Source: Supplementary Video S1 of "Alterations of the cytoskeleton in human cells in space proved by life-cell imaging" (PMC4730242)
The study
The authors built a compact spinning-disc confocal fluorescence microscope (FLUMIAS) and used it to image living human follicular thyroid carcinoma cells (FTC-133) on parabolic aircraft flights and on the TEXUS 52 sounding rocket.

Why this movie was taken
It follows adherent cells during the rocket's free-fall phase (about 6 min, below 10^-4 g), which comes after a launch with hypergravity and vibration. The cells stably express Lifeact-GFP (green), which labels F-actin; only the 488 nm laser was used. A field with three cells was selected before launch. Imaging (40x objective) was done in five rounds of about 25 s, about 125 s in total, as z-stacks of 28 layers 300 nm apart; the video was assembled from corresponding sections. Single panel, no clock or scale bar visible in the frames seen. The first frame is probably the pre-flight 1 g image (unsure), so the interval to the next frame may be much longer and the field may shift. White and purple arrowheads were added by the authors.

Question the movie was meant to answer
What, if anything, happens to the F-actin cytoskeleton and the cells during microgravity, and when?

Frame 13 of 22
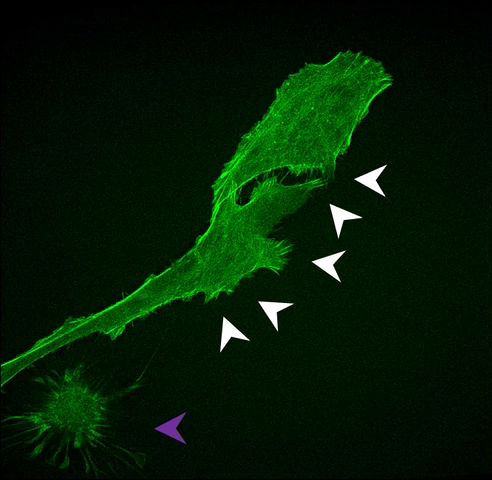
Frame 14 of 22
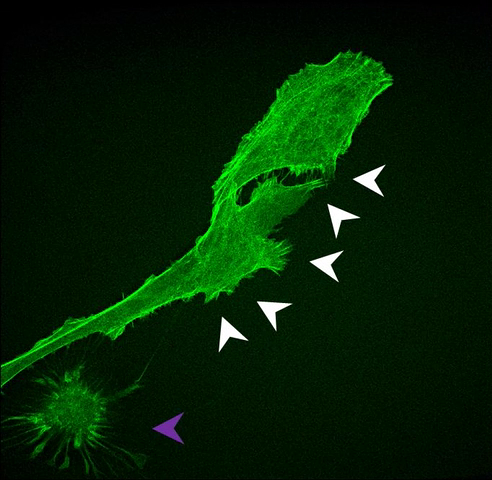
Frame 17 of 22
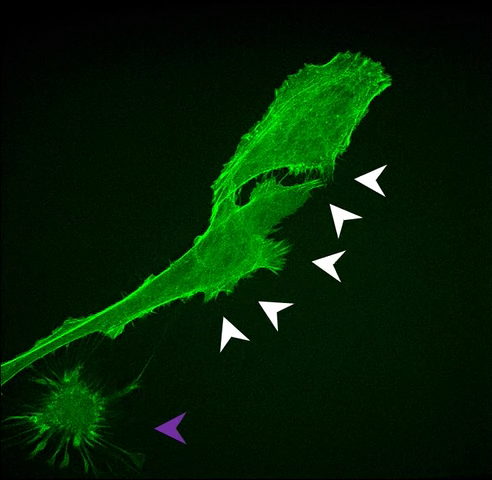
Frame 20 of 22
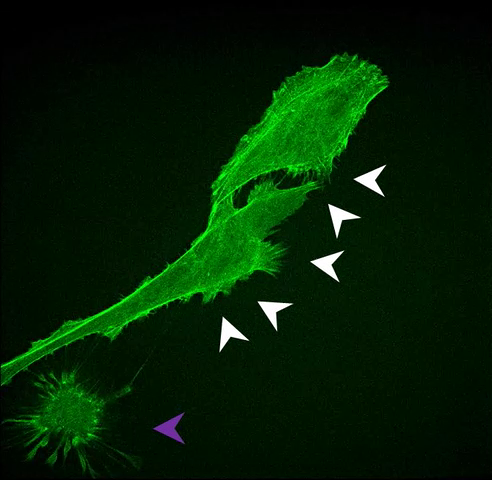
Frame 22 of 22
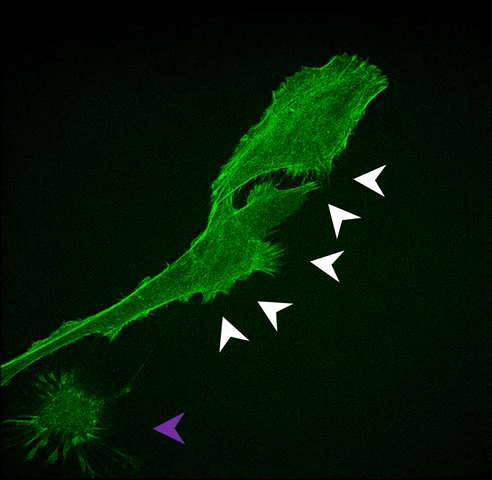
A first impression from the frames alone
The uppermost cell's smooth rounded rim becomes toothed in parallel with the web loss at the middle cell's lobe. Through frame 12 the far rim is a smooth convex edge with short radial fibres inside it and a rounded side corner. From frame 13, and more clearly in 18-22, the edge is scalloped, the radial fibres project as teeth and the corner is more pointed. The notes describe rib exposure only at the lobe. The same change in another cell, on a differently facing margin, suggests a shared process: thin lamella withdraws between rib-like bundles that stay anchored, so protrusion weakens or cortical tension rises in several cells at once. That reading is inference. A change of focal plane could also sharpen the teeth.

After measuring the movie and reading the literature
Rocket-flown cell's rim draws back, turns toothed
In one cancer cell filmed during a rocket's free fall, a rounded edge drew back by about a micrometre and became toothed, but most of the toothing appears across a single gap in the recording where the focal plane also seems to change, so how the teeth form, and whether weightlessness matters, is undecided.

What cannot be settled comes first: without maximum projections, an adhesion marker or a 1 g time-lapse, neither mechanism nor cause can be tested, and the evidence is one rim of one cell.

The uppermost cell ends in a thin rounded apron with short actin ribs. Through frame 12 the apron nearly fills the space between ribs; from frame 13 the outline is notched. Tooth depth goes from 1.1-1.5 px to 2.0-2.4 px at frame 13 and 2.4-2.9 px by frame 21, in 8 of 8 analysis variants. A smooth shoulder of the same cell changes much less. So the observation stands.

Two things happen. First, the rim draws back 2.2-3.0 px, close to a micrometre, between frames 12 and 21, with three different registrations, against 0.3 px or less beforehand. That is real movement. Second, it becomes toothed. Valleys retreated more than tips overall (3.4-4.8 against 2.0-3.1 px), but individually in only 4 of 6 or 5 of 7 cases. The tips are not anchored.

The measurements against a simple web-withdrawal story are weighty. Between 59 and 75% of the gain in tooth depth falls in the single step 12->13, where texture changes in the whole field and arcs inside the rim disappear. Frames 8-22 are three blocks of five, so 'onset at 13' is a gap between rounds. From 17 to 21 teeth and web go back almost together. Focus drift after launch is reported for this microscope. Yet the edge is not sharper later. I hold retraction at 85%, and differential web withdrawal as the main source of the teeth at about 55%.

Nor is it a general event. Of seven margin windows, three retreat clearly: lobe, far rim and the upper cell's right side, in two of three cells; the upper cell's left side does not. The lobe was already ribbed at frame 8.

The paper reports filopodia- and lamellipodia-like structures appearing, perhaps with vibration; Fig 6B shows the toothed rim without comment. Its 1 g and vibration panels have spiked or toothed edges as well, so free fall is not needed.

The closest result opened is growth-cone collapse, where bundles persist as the lamellipodium retracts and the edge turns spiky (PMC3705140). What remains new is a possible, unannotated instance in one FTC-133 cell on a rocket. The practical lesson is modest: a toothed edge in this movie need not mean new protrusions, and projections of the original stacks should be checked before it is read either way.

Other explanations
1. Change of focal plane or section at 12->13 as the main source of the toothing (about 40%). FOR: the step size and timing; arcs inside the rim vanish at that step; interior texture goes from diffuse to punctate to fibrous; round-cell edge gradient rises 0.13->0.20 up to about frame 15; movie built from z-stack sections; the same microscope on a later rocket had launch-induced focus drift needing correction (PMC6567851). AGAINST: edges do not sharpen; retreat and blur test. It does not explain continued retreat at 17->21.
2. Display scaling, bleaching, compression (under 5%): interior steady at 110-116 grey levels from frame 8 except dim frames 13 and 22; neighbours 14 and 21 give the same result.
3. Drift or distortion (under 5%): three independent registrations agree in sign.
4. Teeth growing outward (under 5%): tips retreat 12->21 at all but none advance.
5. CAUSE of retraction: 488 nm light, launch vibration or hypergravity, temperature, spontaneous cycles or microgravity: not separable. A blue-light study finds intensity-dependent motility effects (PMC8718804). Fig 6C (1 g) and 6E (vibration) show spiked or toothed edges too, so such edges do not need free fall.

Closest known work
Nearest: PMC3705140 (opened). Lifeact time-lapse of growth-cone collapse: bundles persist while the surrounding lamellipodium retracts, giving a 'spiky appearance'. Same geometry; differs in cell type and 1 g. Left as new: only that one rim of one FTC-133 cell may do this on a rocket, unannotated by the authors.
- PMC4167701 (opened): lamellipodium protrusion-retraction cycles around filopodia adhesions; retraction attributed to actomyosin. Differs: adhesion maturation is its subject.
- PMC8391736 (opened): concave contractile arcs between adhesive areas. Differs: larger scale, patterned substrate.
- PMC6651518 (opened): same microscope, MCF-7, TEXUS 54; filopodia and lamellipodia more pronounced with time. Differs: no retraction reading.
- PMC6567851 (opened): same microscope, macrophages, 1 g post-flight imaging control, focus drift; its table lists cytoplasmic retraction of osteosarcoma cells on parabolic flights.
- PMC6321223 (opened): fixed FTC-133 cells on a random positioning machine, filopodia and lamellipodia.
- PMC7296148, PMC8553091: abstracts only, not opened.

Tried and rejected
- My own first claim that the web retreats 'about twice as far' and keeps gaining: narrowed. The gain is mostly in one step and 2 of 6 valleys did not outrun their tips.
- My first claim that concavity rising 21->35 px over 15->22 proves non-focal toothing: withdrawn as decisive, because tooth depth over 17->21 hardly changes.
- Whole-image registration: biased by moving arrowheads.
- Threshold 0.6 for concavity and 0.5 for valleys: break into the interior.
- Texture coherence as focus measure: uninformative from frame 8.
- Process edge at light smoothing as control: unstable, up to 2.2 px in frames 18-21; flat 0.79-0.86 at sigma 2.
- Each block as a repeated z-sweep: not supported, position and concavity do not reset. The paper does not say what separates frames within a block.

